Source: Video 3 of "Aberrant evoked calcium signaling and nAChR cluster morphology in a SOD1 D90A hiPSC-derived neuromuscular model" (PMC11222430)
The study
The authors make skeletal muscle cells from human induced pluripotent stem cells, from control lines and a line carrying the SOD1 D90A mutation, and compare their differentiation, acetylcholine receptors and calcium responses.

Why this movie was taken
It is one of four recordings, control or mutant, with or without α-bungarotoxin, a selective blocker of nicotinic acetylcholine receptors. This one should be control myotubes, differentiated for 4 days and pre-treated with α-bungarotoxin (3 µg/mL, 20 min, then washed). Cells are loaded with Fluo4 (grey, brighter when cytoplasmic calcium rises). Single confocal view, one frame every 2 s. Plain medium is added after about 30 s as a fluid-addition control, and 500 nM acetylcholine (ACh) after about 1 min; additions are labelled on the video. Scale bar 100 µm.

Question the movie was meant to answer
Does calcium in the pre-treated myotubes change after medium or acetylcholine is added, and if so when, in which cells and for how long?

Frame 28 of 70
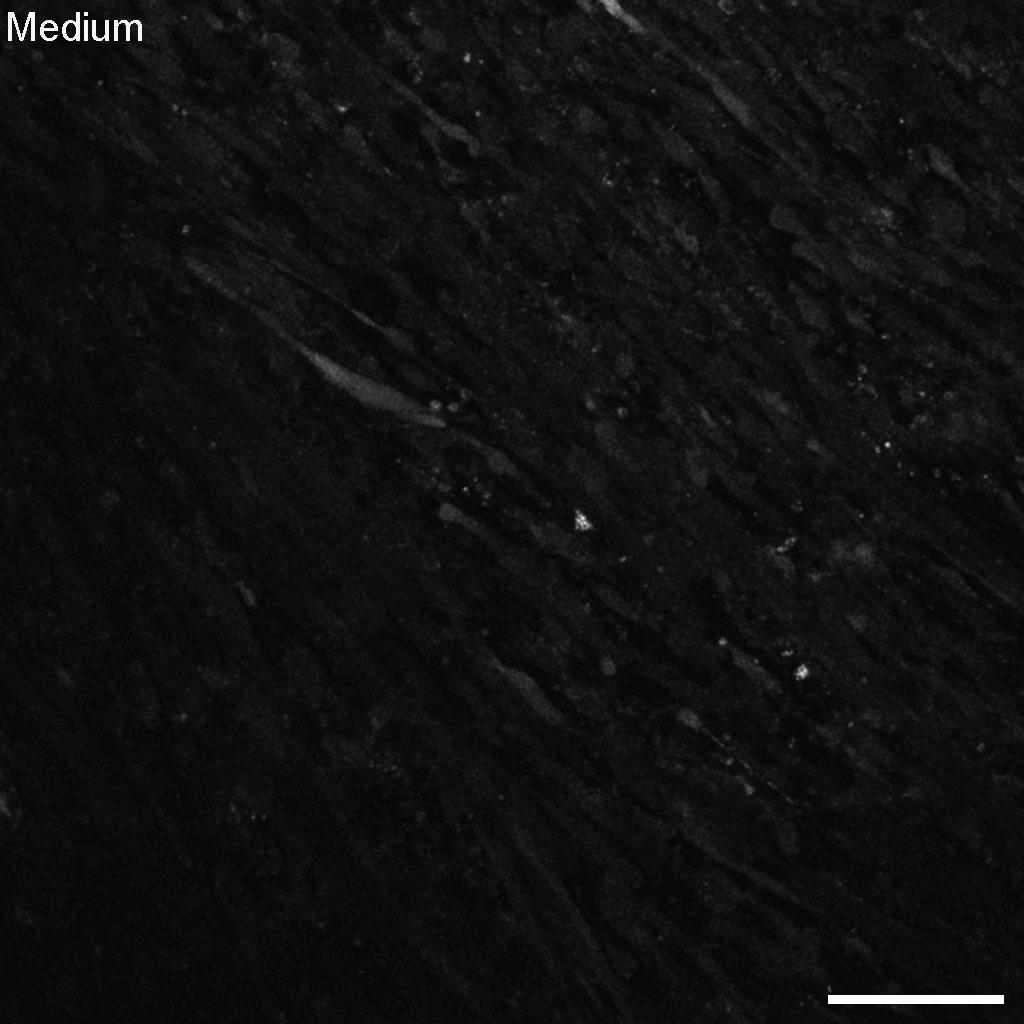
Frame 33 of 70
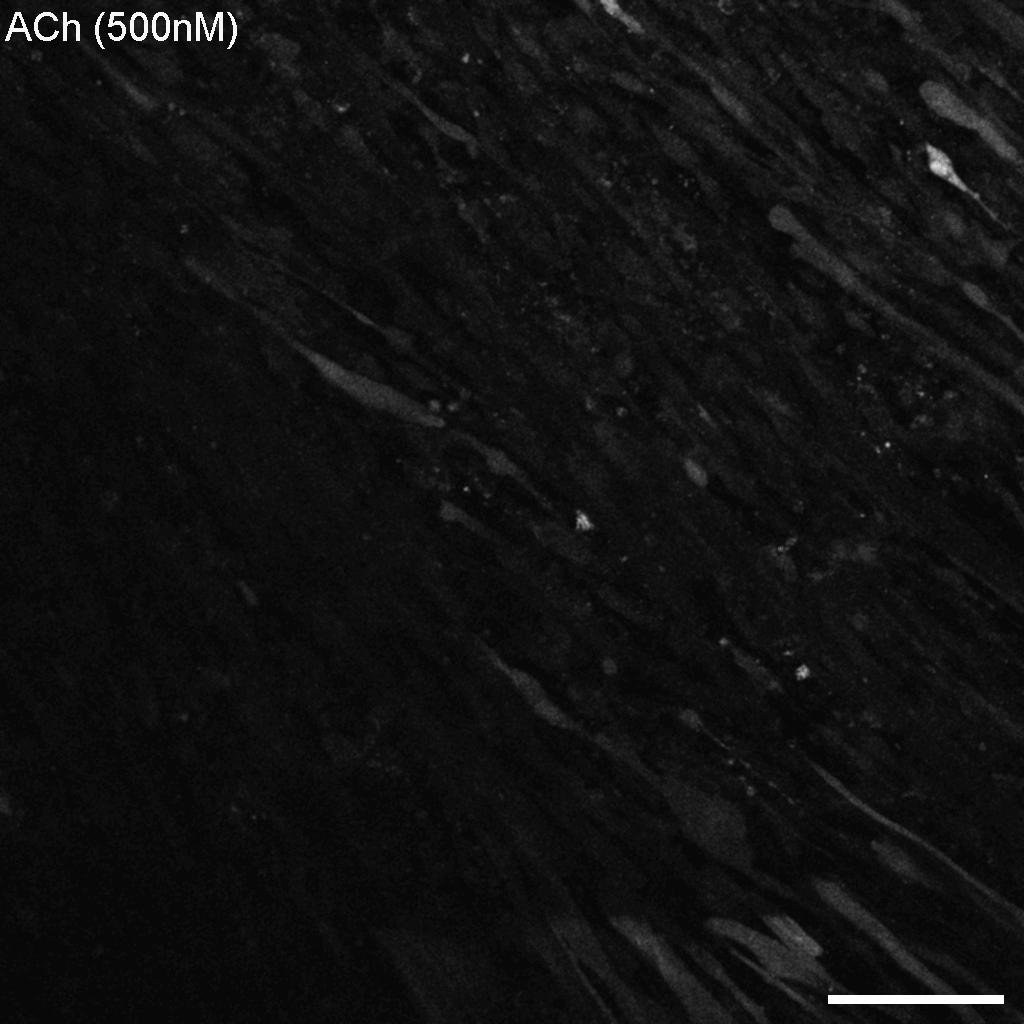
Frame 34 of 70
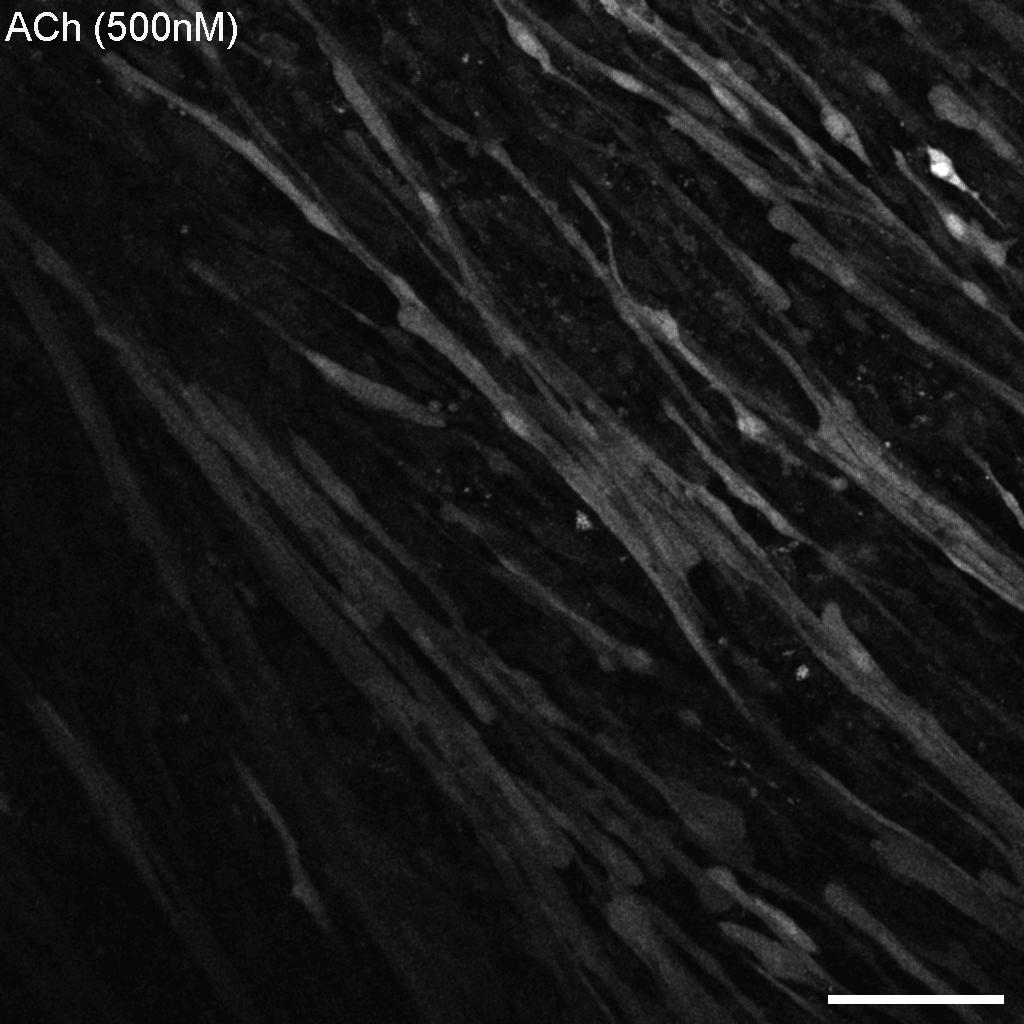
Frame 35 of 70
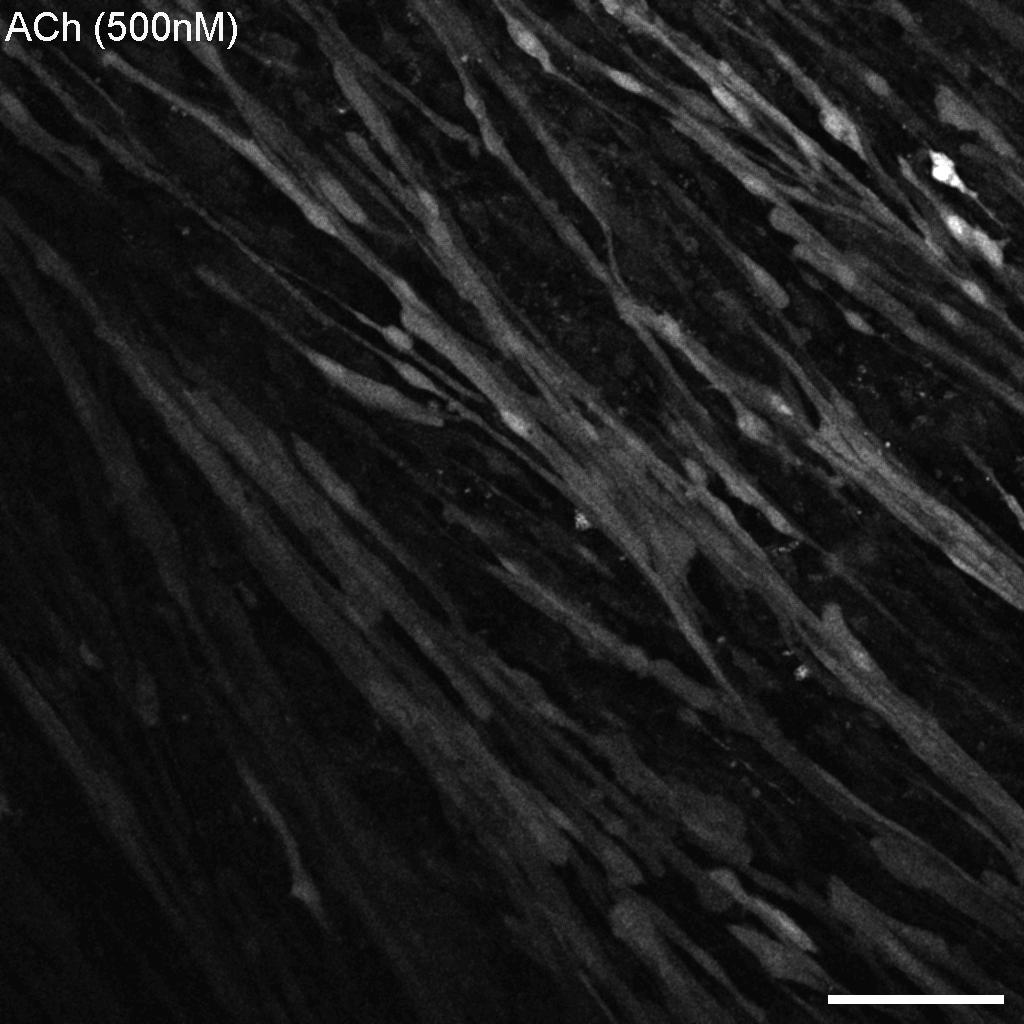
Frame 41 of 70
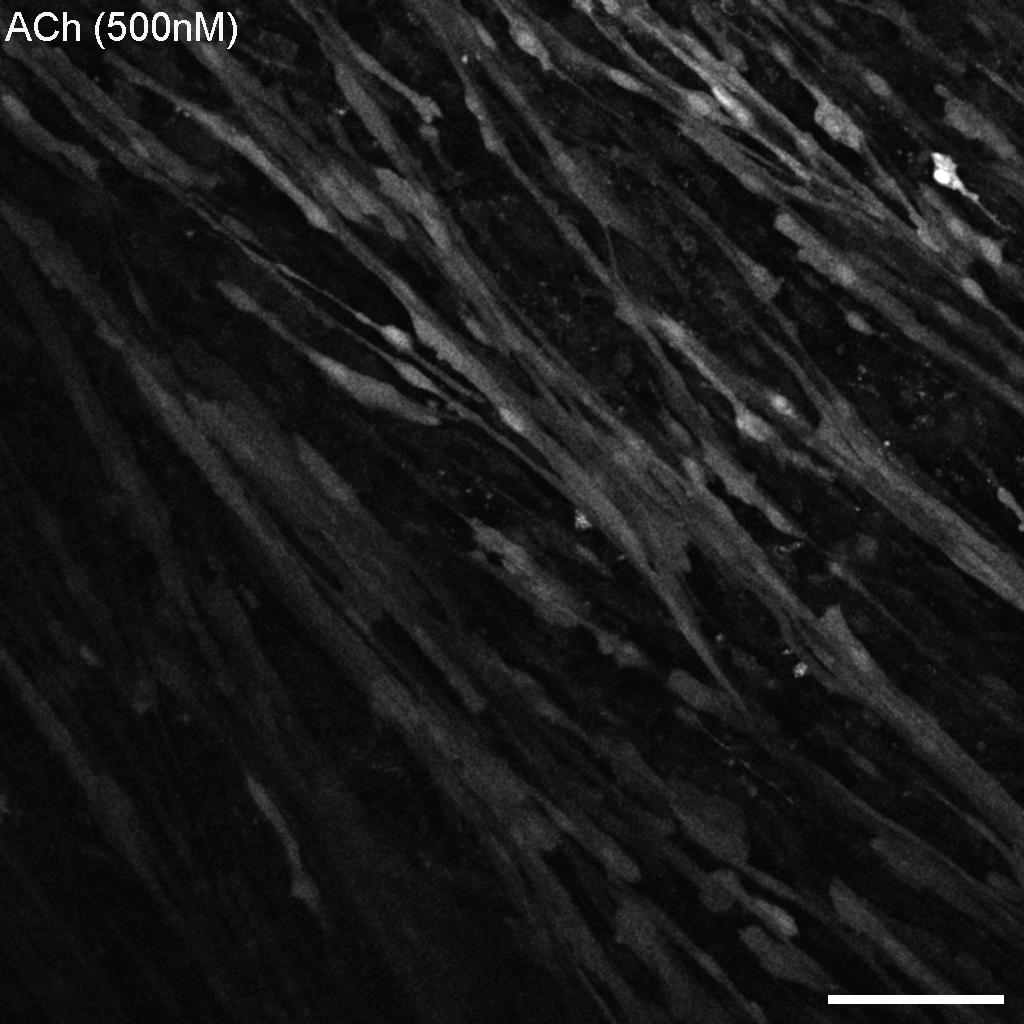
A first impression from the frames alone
Separate myotubes may switch on far more synchronously than the 2 s frame interval can show. In frame 33 several separate lower-edge myotubes are lit only below one common level and dark above it; in frame 34 the whole field is lit and the lower strip is little brighter. If the confocal scans downward, these cells rose within the time of a few scan lines, much less than 2 s, and nearly reached their full signal at once. Such tight timing across cells without visible contact is hard to get from acetylcholine carried by flow alone. It would suggest electrical or field coupling, or a very sharp dose front. A focus or illumination jump during the scan could give the same edge, and late cells in frames 35 and 36 show the coupling cannot be universal.

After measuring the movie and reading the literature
Neighbouring myotubes switch on within tens of milliseconds
When acetylcholine reaches these cultured human muscle cells, several neighbouring cells turn their calcium on within about 45 milliseconds of each other, so the microscope's slow scan shows the switch as a cut across the cells; whether the cells are wired together or are simply reached by the drug together is untested.

What drives the synchrony cannot be tested with these files: no blocker, dye transfer or delivery record exists. What can be measured is the timing.

Human myotubes in this recording, by file number control cells pre-treated with alpha-bungarotoxin, were given acetylcholine. The first reader saw lower-edge cells lit only below one level in frame 33. That is correct: in frame 34 the same cells continue upward. A confocal microscope here scans downward, so the cut is a clock. Under a fixed rule, 14 of 21 profiles right of x=500 switch within five rows of row 915.9, and 7 of 21 are later by up to 31 rows. Two bundles 115 um apart have medians of 915.6 and 915.7; a third has 927.4 and a left-hand one 929.7. All four medians fall within about 28 ms, if a frame fills its 2 s. 'One common level' is thus fair for two bundles and approximate for four. Just below the cut, signal is already at its frame-34 level (ratio 1.01-1.02).

It is not an optical jump: cells already bright show no step there and cell-free ground stays flat.

All three other acetylcholine movies contain a lit-below, dark-above frame, but only Video 4 is equally clean; Video 2 is ragged and Video 1 graded, with 33% of responding pixels lit. With one movie per condition, nothing is claimed about genotype or toxin.

Nearly full amplitude within about 20 ms fits a whole-cell action potential; light-driven C2C12 myotubes fill within 25 ms and leave neighbours silent. Synchrony between cells could come from a steep acetylcholine front or from electrical ties. Against ties, 19 of 20 spontaneous events before the drug stayed solitary, though only two were in this movie; the Video 4 cut tilts by about 0.1 s across the field; and cells at x<350 light a frame or two late. For ties, the two-bundle agreement is tight, and most cells that fired in frames 31-32 decayed and rose again in frame 34 with the rest; a second swirl would do the same. I favour a front triggering action potentials (about 60%), then local coupling or incomplete fusion (about 30%). 'Hard to get from flow alone' is not established.

In what I read, the paper averages myotubes at 2 s steps and does not mention sub-frame timing; its Figure S1 could not be opened. The nearest known work reports near-synchronous, apparently coupled firing in rat myotubes. New here is only an indirect, acetylcholine-evoked human case, and a warning that onset frames mix before and after.

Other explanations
Local electrical coupling, or hidden continuity by incomplete fusion: about 30%. For: the two-bundle agreement, the re-rise in frame 34, and published synchronous potentials in rat myotube cultures. Against: 19 of 20 spontaneous events solitary (weak, since such events may not be action potentials), 7 of 21 profiles later, third bundle median ~12 rows later, left cells >=50 rows late, tilted Video 4 edge. The bundles may be branches of one syncytium. Field-wide coupling <5%.
A second bolus or swirl explains the re-rise equally well; pipetting is not recorded.
Focus, illumination or splice artefact: <3%; pre-lit cells and background carry no step.
Mechanical response to fluid: about 3%; medium addition gave no such event.
Muscarinic or slow store release as trigger of the edge: <5%; ~20 ms is too fast (established knowledge), though it may sustain the plateau.

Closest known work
Nearest: PMC5095645 (opened): cultured rat myotubes on microelectrodes fire bursts in apparent synchrony over 0.8 mm, propagation 150-200 cm/s, read as partly fused, electrically coupled cells. Same: near-synchrony of cultured myotubes. Differs: spontaneous, electrical, rat. Left as new: an ACh-evoked, calcium version in human iPSC myotubes, with cause unknown.
PMC5593883 (opened): optogenetic C2C12; whole cell fills in <25 ms, adjacent cells unaffected. Same rise time; argues against coupling.
PMC4672046 (opened): human stem-cell myotubes, 100 uM ACh raises Fluo-4 calcium; no cell-to-cell timing in passages read.
PMC7712960 (opened): hiPSC myotubes contract together under a common electrical drive.
PMC5760720 (opened): ACh calcium transients in hPSC muscle; no inter-cell timing in passages read.
PMC1513252 (opened): states myotubes lose connexin 43, against gap-junction coupling.

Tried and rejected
Column-wise fits mix scan cuts with slanted outlines (SD 14 rows, ~27 ms). Hand-read axis profiles gave an over-tight answer; the rule-based rerun loosened it. Cut-point search gave few reliable groups in Videos 1 and 2, so no cell-level spread is claimed there. A 'background' mask rose below the edge (1.82) because cells shift between 33 and 34; replaced by cell-free x<250. Spontaneous events in frames 3-4 and after 25 (a whole-field difference spike in Video 1 at frame 26) were excluded from the final count. No scan cut was established for the frame-31 group, nor for Video 1's second jump at frame 34.

